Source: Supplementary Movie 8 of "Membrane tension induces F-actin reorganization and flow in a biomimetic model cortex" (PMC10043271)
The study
The authors build a cell-free model of the cell cortex by enclosing purified actin, Arp2/3, VCA, cofilin, gelsolin and skeletal muscle myosin II inside liposomes (lipid vesicles). VCA is bound to nickel lipid at the inner membrane, so that a thin branched actin layer forms there. The liposomes stick to positively charged poly-L-lysine (PLL), and the authors study how membrane and cortical stresses affect each other.

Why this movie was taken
It follows one liposome containing both actin and myosin (an actomyosin liposome) on a coverslip coated with 2 mg/mL PLL. Myosin is loaded with blebbistatin, an inhibitor that the authors inactivate with 488 nm light. Four panels: fluorescent actin (top left), fluorescent myosin (top right), DIC transmitted light (bottom left), and the overlay with actin red and myosin green (bottom right). The printed clock runs from 0.0 to 4.0 min over 9 frames. Scale bar 10 µm. The focal plane is not stated for this movie.

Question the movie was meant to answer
Do the shape and integrity of an adhered actomyosin liposome change over time, and how are actin and myosin distributed as this happens?

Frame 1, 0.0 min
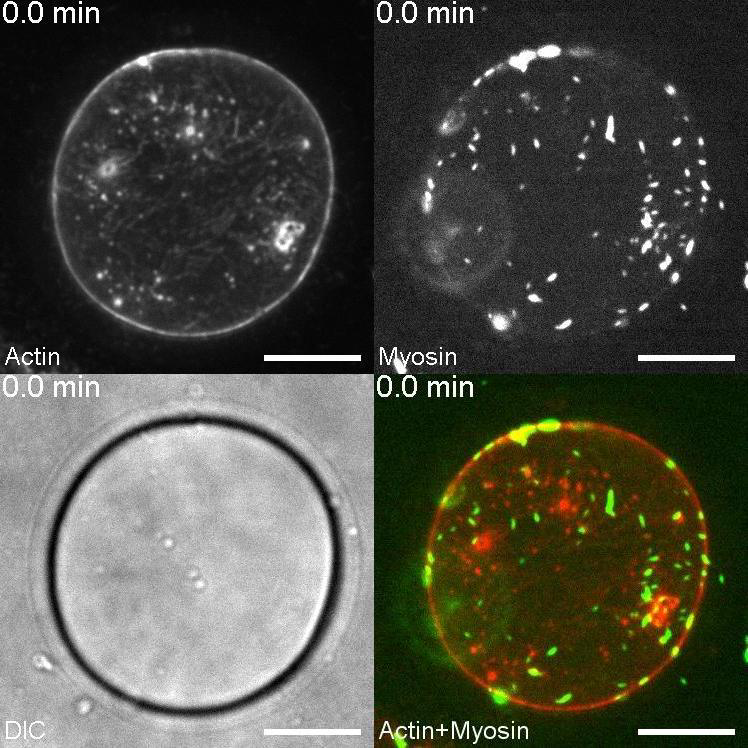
The liposome is a minimal cell cortex: VCA, anchored to nickel lipid on the inner membrane, activates Arp2/3 to nucleate a branched actin layer there, while cofilin severs filaments and gelsolin severs and caps them, keeping the network dynamic. Skeletal muscle myosin II assembles into bipolar filaments that can pull on actin once light inactivates blebbistatin. Outside, positively charged PLL attracts the membrane; spreading on it should raise membrane tension. The experiment asks whether the vesicle withstands adhesion and cortical contraction together, and where the two proteins go.

At the start the liposome is intact, nearly circular and about 29 µm wide, with a smooth, sharply refractile DIC edge. Actin forms a thin, continuous shell under the membrane, so the cortex has assembled and shows no obvious gap. Actin also forms puncta, faint filaments or bundles and a few larger aggregates within the outline; without a known focal plane, these could lie in the lumen or on the adhered membrane. Myosin is patchy, in short rod-like clusters, probably stacks of thick filaments. Many dot the cortex, with the largest at one stretch of the rim beside a local actin thickening, and others crowd near the biggest actin aggregate. One frame cannot show whether the motors are already pulling.

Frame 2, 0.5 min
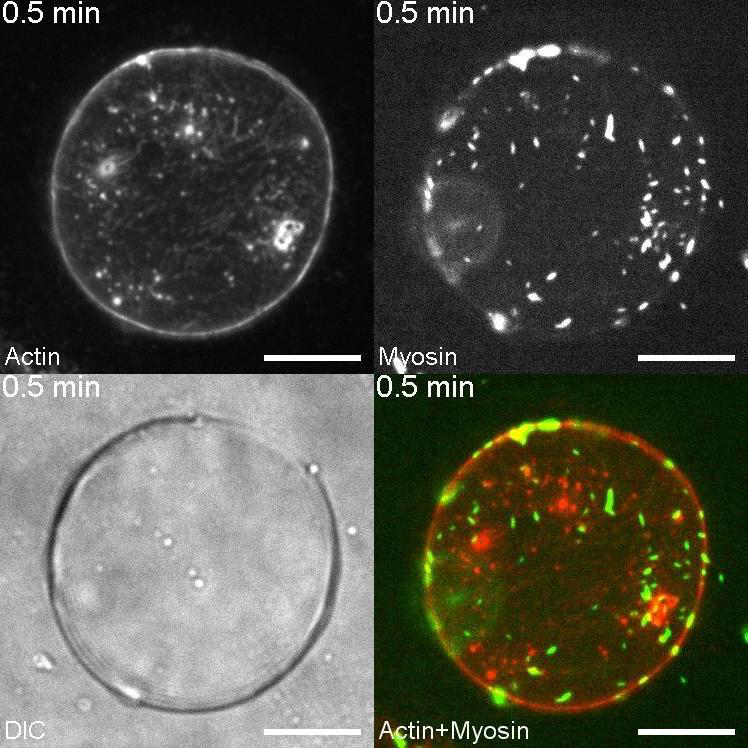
The liposome has probably become leaky and begun to sink toward the PLL within half a minute, while its actin-marked outline stays about 29 µm wide. Its strong DIC edge, which reports the refractive step between contents and medium, has lost about half its contrast and almost vanished along one arc between a kinked stretch of rim and a bright bead. Solute exchange through a pore too small to resolve would explain this: related liposomes hold sucrose and dextran inside and glucose outside (PMC11236970), and in another actomyosin liposome from this study the DIC edge fades while the outline stays intact. Loss of DIC contrast alone therefore does not show collapse.

Myosin gives the better sign of flattening. A broad, blurred myosin ring that overlapped the rim shrinks from about 12 to 7-8 µm and grows brighter, as expected if a cluster high on the upper cortex came closer to focus, although a small focus change could contribute.

The cortex outlasts these changes: actin still forms a continuous rim, slightly broader beside the faded arc, and in-focus myosin rods stay in place, as if held by adhesion or the network. No actin is seen contracting inward, so nothing here shows that motors made the leak.

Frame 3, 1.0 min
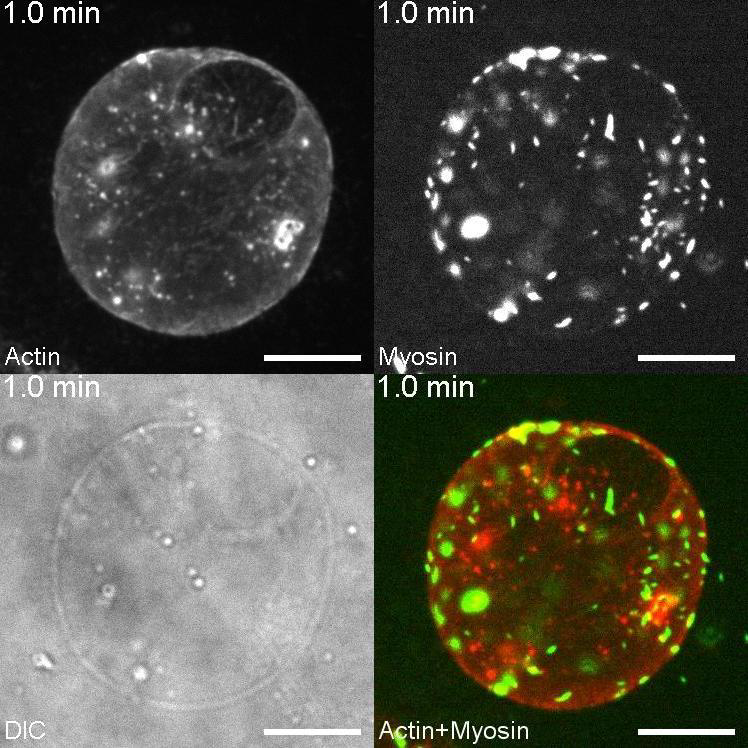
The liposome has ruptured: its upper membrane and cortex have probably opened beside the arc that faded first and come down onto the adhered side. Actin now outlines an oval opening about 13 by 10 µm, matched by a faint DIC contour, while actin haze has risen across the rest of the footprint, as expected if the upper cortex dropped into focus. The strong DIC edge is gone all round, so the contents have probably mixed with the medium, completing the leak inferred earlier.

Within the opening, actin puncta, fine filaments and a large myosin rod stay in place, so they probably lie on the adhered lower membrane. The diffuse myosin ring has become a compact, bright cluster, and blurred myosin spots have appeared, consistent with the upper cortex descending toward the coverslip.

The footprint remains about 29 µm wide, so PLL adhesion still holds it. Adhesion tension probably widened the pore; myosin may have helped, but it is not concentrated along most of the opening's inner edge.

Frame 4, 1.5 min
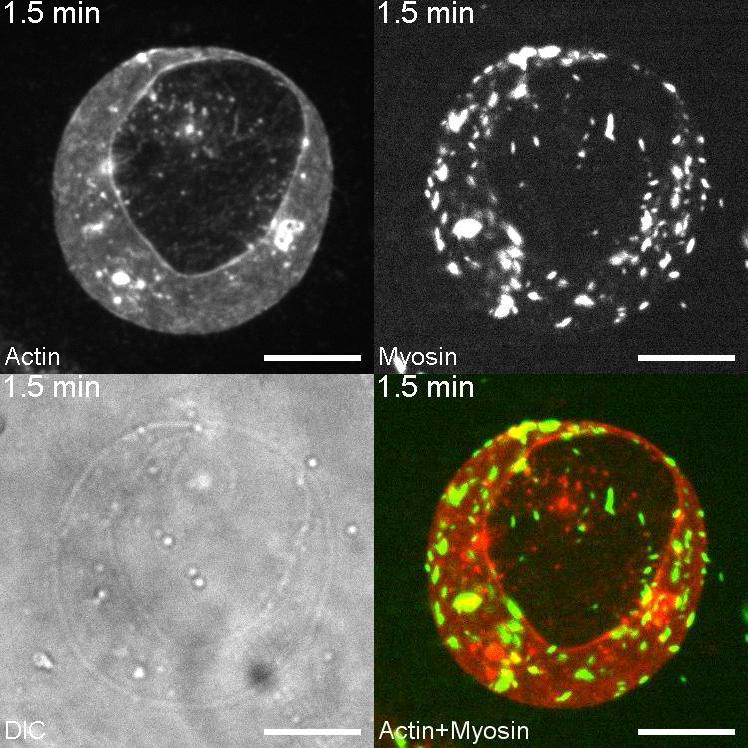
The ruptured upper cortex has pulled back across much of the vesicle, and its opening has grown from about 13 by 10 µm to 20 by 22 µm, roughly tripling in area. The edge nearest the rim barely moved, while the far edge retreated about 12 µm, so the cortex withdrew mainly away from the first break. Actin now fills a brighter, sharply bounded band between the opening and the outer rim, probably where upper cortex has settled over the adhered layer.

Myosin supports that settling: blurred spots over the opening have gone, while sharp clusters have appeared in the band. Rods and actin puncta inside the opening stay put, as expected on adhered lower membrane.

The 29 µm footprint still holds, so the whole cortex has not contracted inward. Adhesion tension probably drives the retreat. Myosin now gathers along parts of the lower edge, but it could be carried there rather than pulling, and other stretches have little.

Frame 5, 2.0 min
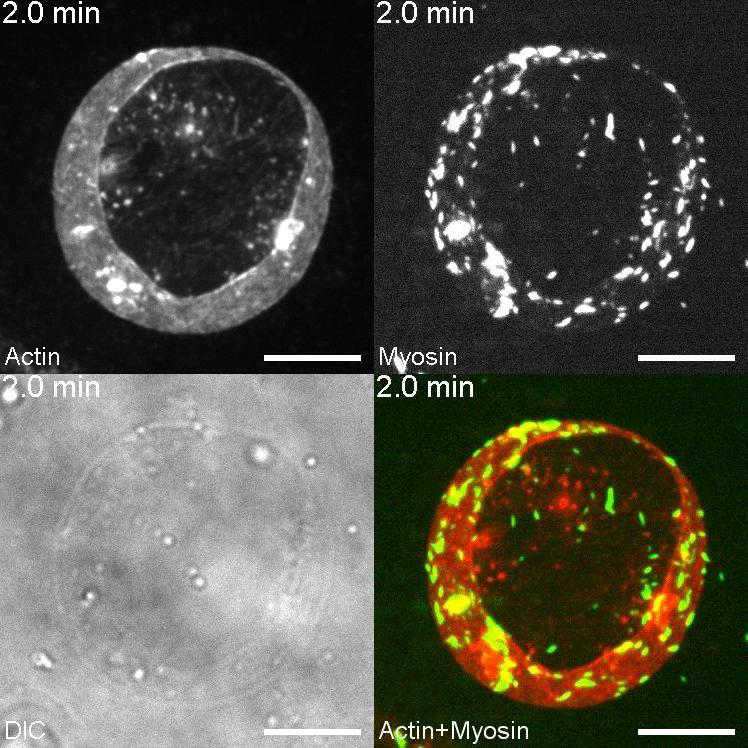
The upper cortex keeps peeling back toward the adhered rim, but more slowly: its far edge retreats only about 2-3 µm, against roughly 12 µm in the previous half-minute, and the opening reaches about 21 by 24 µm. Slowing fits membrane tension being spent through the rupture, with drag or adhesion within the settled band resisting further retreat.

The band's actin brightens as it narrows, so the retracting cortex is probably compacting or folding rather than just disassembling. Rods and established puncta in the opening hold their positions, as does one myosin cluster beside the lower edge, supporting a separate layer fixed to the lower membrane. A few actin spots just inside the edge are brighter than before in places that were already open, so they are not simply uncovered; actin may be gathering there. Other myosin clusters travel outward by about 1-3 µm and gather into a larger mass, with more actin overlap, so they probably belong to the moving upper cortex.

Myosin contraction could contribute to this compaction, but passive transport would look similar. The 29 µm footprint still shows no inward pull on the adhered cortex.

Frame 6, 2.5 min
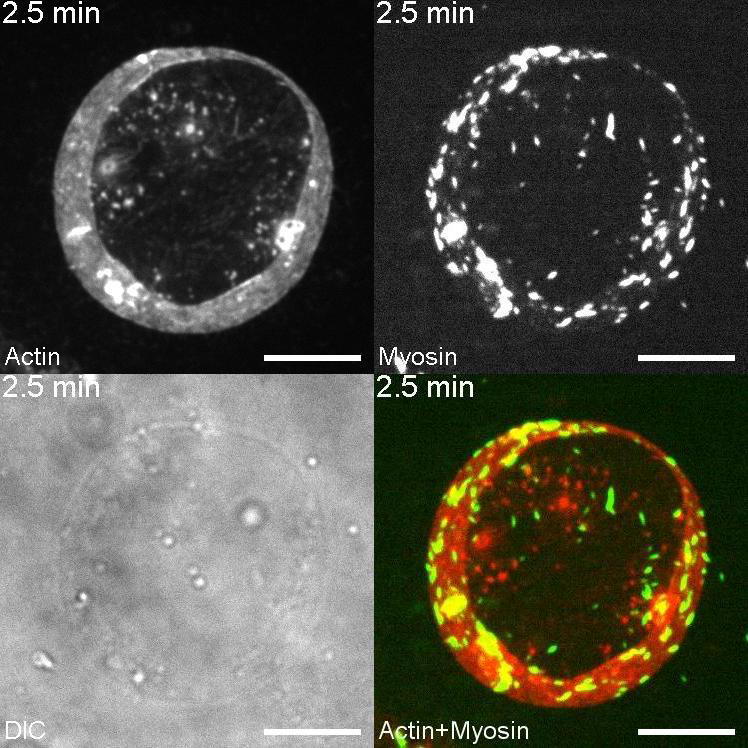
The torn upper cortex is still withdrawing toward the adhered rim, but it is slowing further. Its edge moves back about 1 µm along the widest part of the band, less than half the previous step, and the opening reaches roughly 23 by 25 µm. This fits a driving tension that is nearly spent, or rising resistance as the remaining band compacts and rubs against or sticks to the layer below.

The exposed layer is changing too: several actin spots brighten 2-3 µm inside the moving edge, where the lower layer was already exposed, while fainter actin around them dims. They carry little or no myosin signal. Actin is probably gathering locally on the adhered membrane, by assembly or coalescence. The retreat also fully exposes a diffuse actin aggregate that the band's edge had partly covered; it stays in place, as do the myosin rods.

By contrast, the large myosin clusters in the widest part of the band shift outward by about 0.2-1.2 µm, so they are probably carried with the moving cortex. The footprint stays about 29 µm wide. Local contraction within the band remains possible, but shared transport explains these movements as well.

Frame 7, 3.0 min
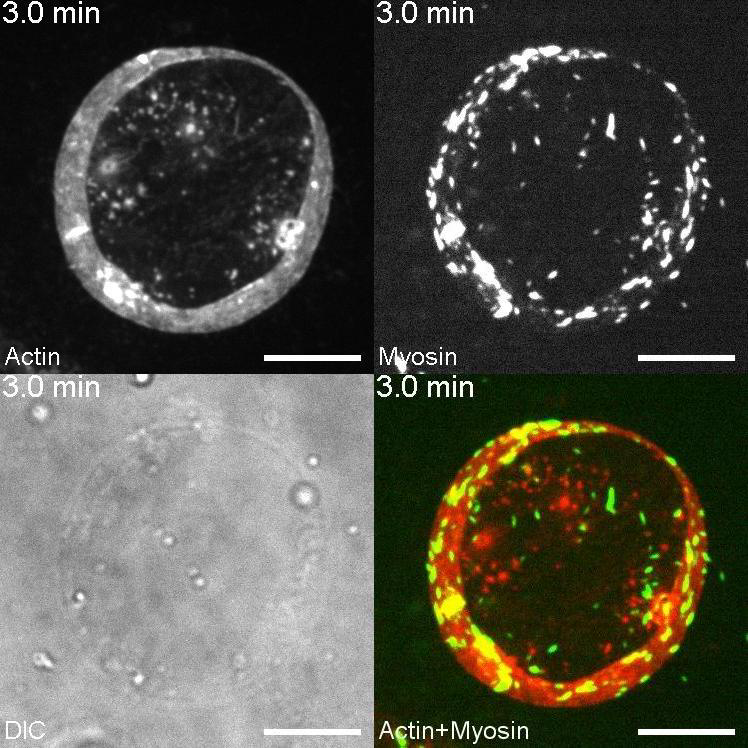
The torn upper cortex is nearly at rest, with only a slow, uneven creep toward the adhered rim. Its edge retreats about 0.3-0.6 µm along the widest part of the band and less elsewhere, leaving an opening of roughly 24 by 25 µm. Most of the driving tension has probably been spent, while the compacted band meets growing resistance from the layer beneath.

The adhered lower layer keeps gaining bright actin spots, some more than 4 µm from the moving edge, so the retreat cannot simply have uncovered them. They brighten in fixed places while the diffuse actin around them fades, and myosin does not collect on them, so local actin assembly or coalescence is more likely than motor clustering. Deposition from the surrounding fluid remains possible. The myosin rods within the opening stay put. Large myosin clusters near the moving edge shift outward by about 0.3-0.6 µm with the actin, again consistent with passive transport.

Blebbistatin's state cannot be read here, but motors, if active, are not drawing the 29 µm footprint inward: adhesion still holds the outer cortex.

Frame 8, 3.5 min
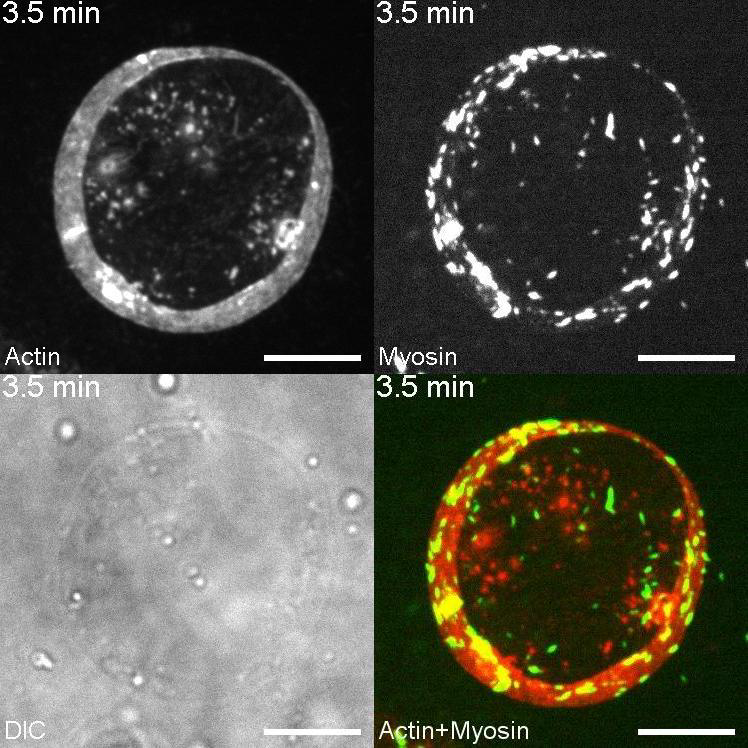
The torn upper cortex has almost stopped, with only about 0.3 µm of further retreat along its widest part and little elsewhere, so the opening stays at roughly 24 by 26 µm. Residual tension is probably now nearly balanced by adhesion and drag in the compacted band. The opening shows no sign of closing, and the refractile DIC edge has not returned, so the vesicle has not resealed and refilled.

The adhered layer is still active: actin spots continue to brighten and a few new ones appear, some more than 6 µm from the band. Most are fixed and free of myosin, fitting continued local gathering of actin on the membrane. A blurred mid-opening patch, faint half a minute ago, is also brighter; whether it is assembling actin or material settling from above cannot be told. The largest myosin cluster in the band shifts outward by about 0.3 µm with its actin, while rods on the lower membrane stay fixed.

The unchanged 29 µm footprint indicates that adhesion still holds the outer cortex, whether or not the motors are active.

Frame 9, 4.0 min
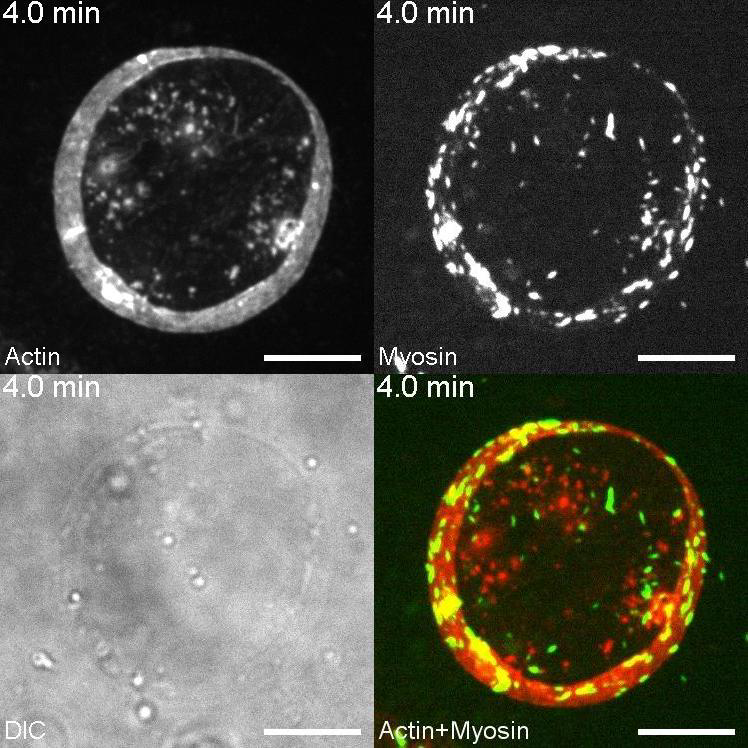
The torn cortex has effectively come to rest. The opening stays at about 24 by 26 µm, with at most about 0.2 µm of further creep, and the large myosin clusters hold their places with the actin. Residual tension is therefore probably balanced by adhesion and drag in the compacted band. DIC shows only faint contours along parts of the band, as expected for a thin collapsed layer rather than a refilled vesicle.

Actin on the adhered membrane is not at rest: several spots keep brightening and another appears about 7 µm from the band. The blurred mid-opening patch has vanished, so it was probably loose material, unlike the spots that have persisted and grown in place.

Over four minutes, the liposome lost its integrity but kept its 29 µm footprint. Actin ended mainly in an uneven peripheral band, widest opposite the first break, with bright spots added to the layer inside; most myosin lies within the band, with scattered rods left on the lower membrane. That outward retreat fits adhesion-driven rupture, with no inward collapse of the whole cortex. Without a myosin-free or blebbistatin-inhibited comparison, this movie cannot show how much motor stress contributed.

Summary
VCA on the inner membrane activates Arp2/3 to build a thin branched actin cortex. Myosin II clusters associate with it, while PLL holds the membrane from outside and probably puts it under tension. At 0.0 min the liposome is intact, about 29 µm wide, with a continuous actin shell. By 0.5 min its DIC edge has lost about half its contrast, so it is probably leaking through a pore too small to resolve, and a blurred myosin ring has tightened as if the upper cortex were sinking. By 1.0 min the upper cortex has opened near the rim, leaving a gap of about 13 by 10 µm, and the DIC edge is gone. The gap reaches about 20 by 22 µm at 1.5 min as the cortex retracts mainly away from the first break. Retreat then slows through 2.0-3.5 min and has effectively stopped by 4.0 min, at about 24 by 26 µm. The torn cortex is compacted into a peripheral band. Myosin rods stay fixed on what is probably the adhered lower membrane, where new actin spots brighten from about 2.0 min. The footprint narrows by only about 1%, so adhesion outlasts rupture.

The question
The movie clearly shows that integrity is lost: the liposome is intact at 0.0 min, open at 1.0 min, and neither reseals nor refills by 4.0 min. Its outline keeps its size, while its three-dimensional shape probably collapses. Distribution is also clear in this plane: the thin actin shell becomes an uneven peripheral band, and bright actin spots accumulate in the layer inside it (2.0-4.0 min). Roughly four-fifths of the detected myosin signal ends in the band, overlapping actin more than before, with rods remaining inside the opening. The cause is answered only partly. Retraction toward the adhered rim fits adhesion-driven rupture, and in other work cytoskeletal vesicles on adhesive glass burst within a minute (PMC6301914). One liposome, without a matched control or stated focal plane, cannot separate adhesion from motor stress.

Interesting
1. New actin spots brighten within the exposed lower layer, up to about 7 µm from the retreating edge, while diffuse actin around them fades and myosin stays away. Between 1.5 and 4.0 min, 16 spots brightened strongly and 2 dimmed. The selective gain is clear; assembly, coalescence and deposition are all possible causes. In Supplementary Movie 5 such spots form before rupture, so an open vesicle is not required. Imaging labelled VCA and lipid with actin would help.

2. The cortex retreats about 12 µm in one half-minute, then 2-3 µm and progressively less. Spent tension or rising drag on the lower layer could explain this. In the bare liposome of Supplementary Movie 1, DIC contrast also fades before a large opening is visible, but the opening then sweeps nearly the whole upper membrane away in about 1.4 min, without leaving a dense band. The cortex may be what stalls retreat, but PLL dose (10 mg/mL) and label differ, so this is a guess. Faster imaging at matched PLL, with and without cortex and active myosin, would test it.

3. The torn cortex stays within the original footprint, whereas in Supplementary Movie 5, on the same 2 mg/mL PLL, actin and myosin spread well beyond it after rupture. A cortex therefore does not always prevent unrolling. Where the membrane first breaks, or how firmly the rim is held, might decide; this is a guess. Unlabelled membrane could also have spread here unseen. Labelling the lipid across many liposomes would test it.

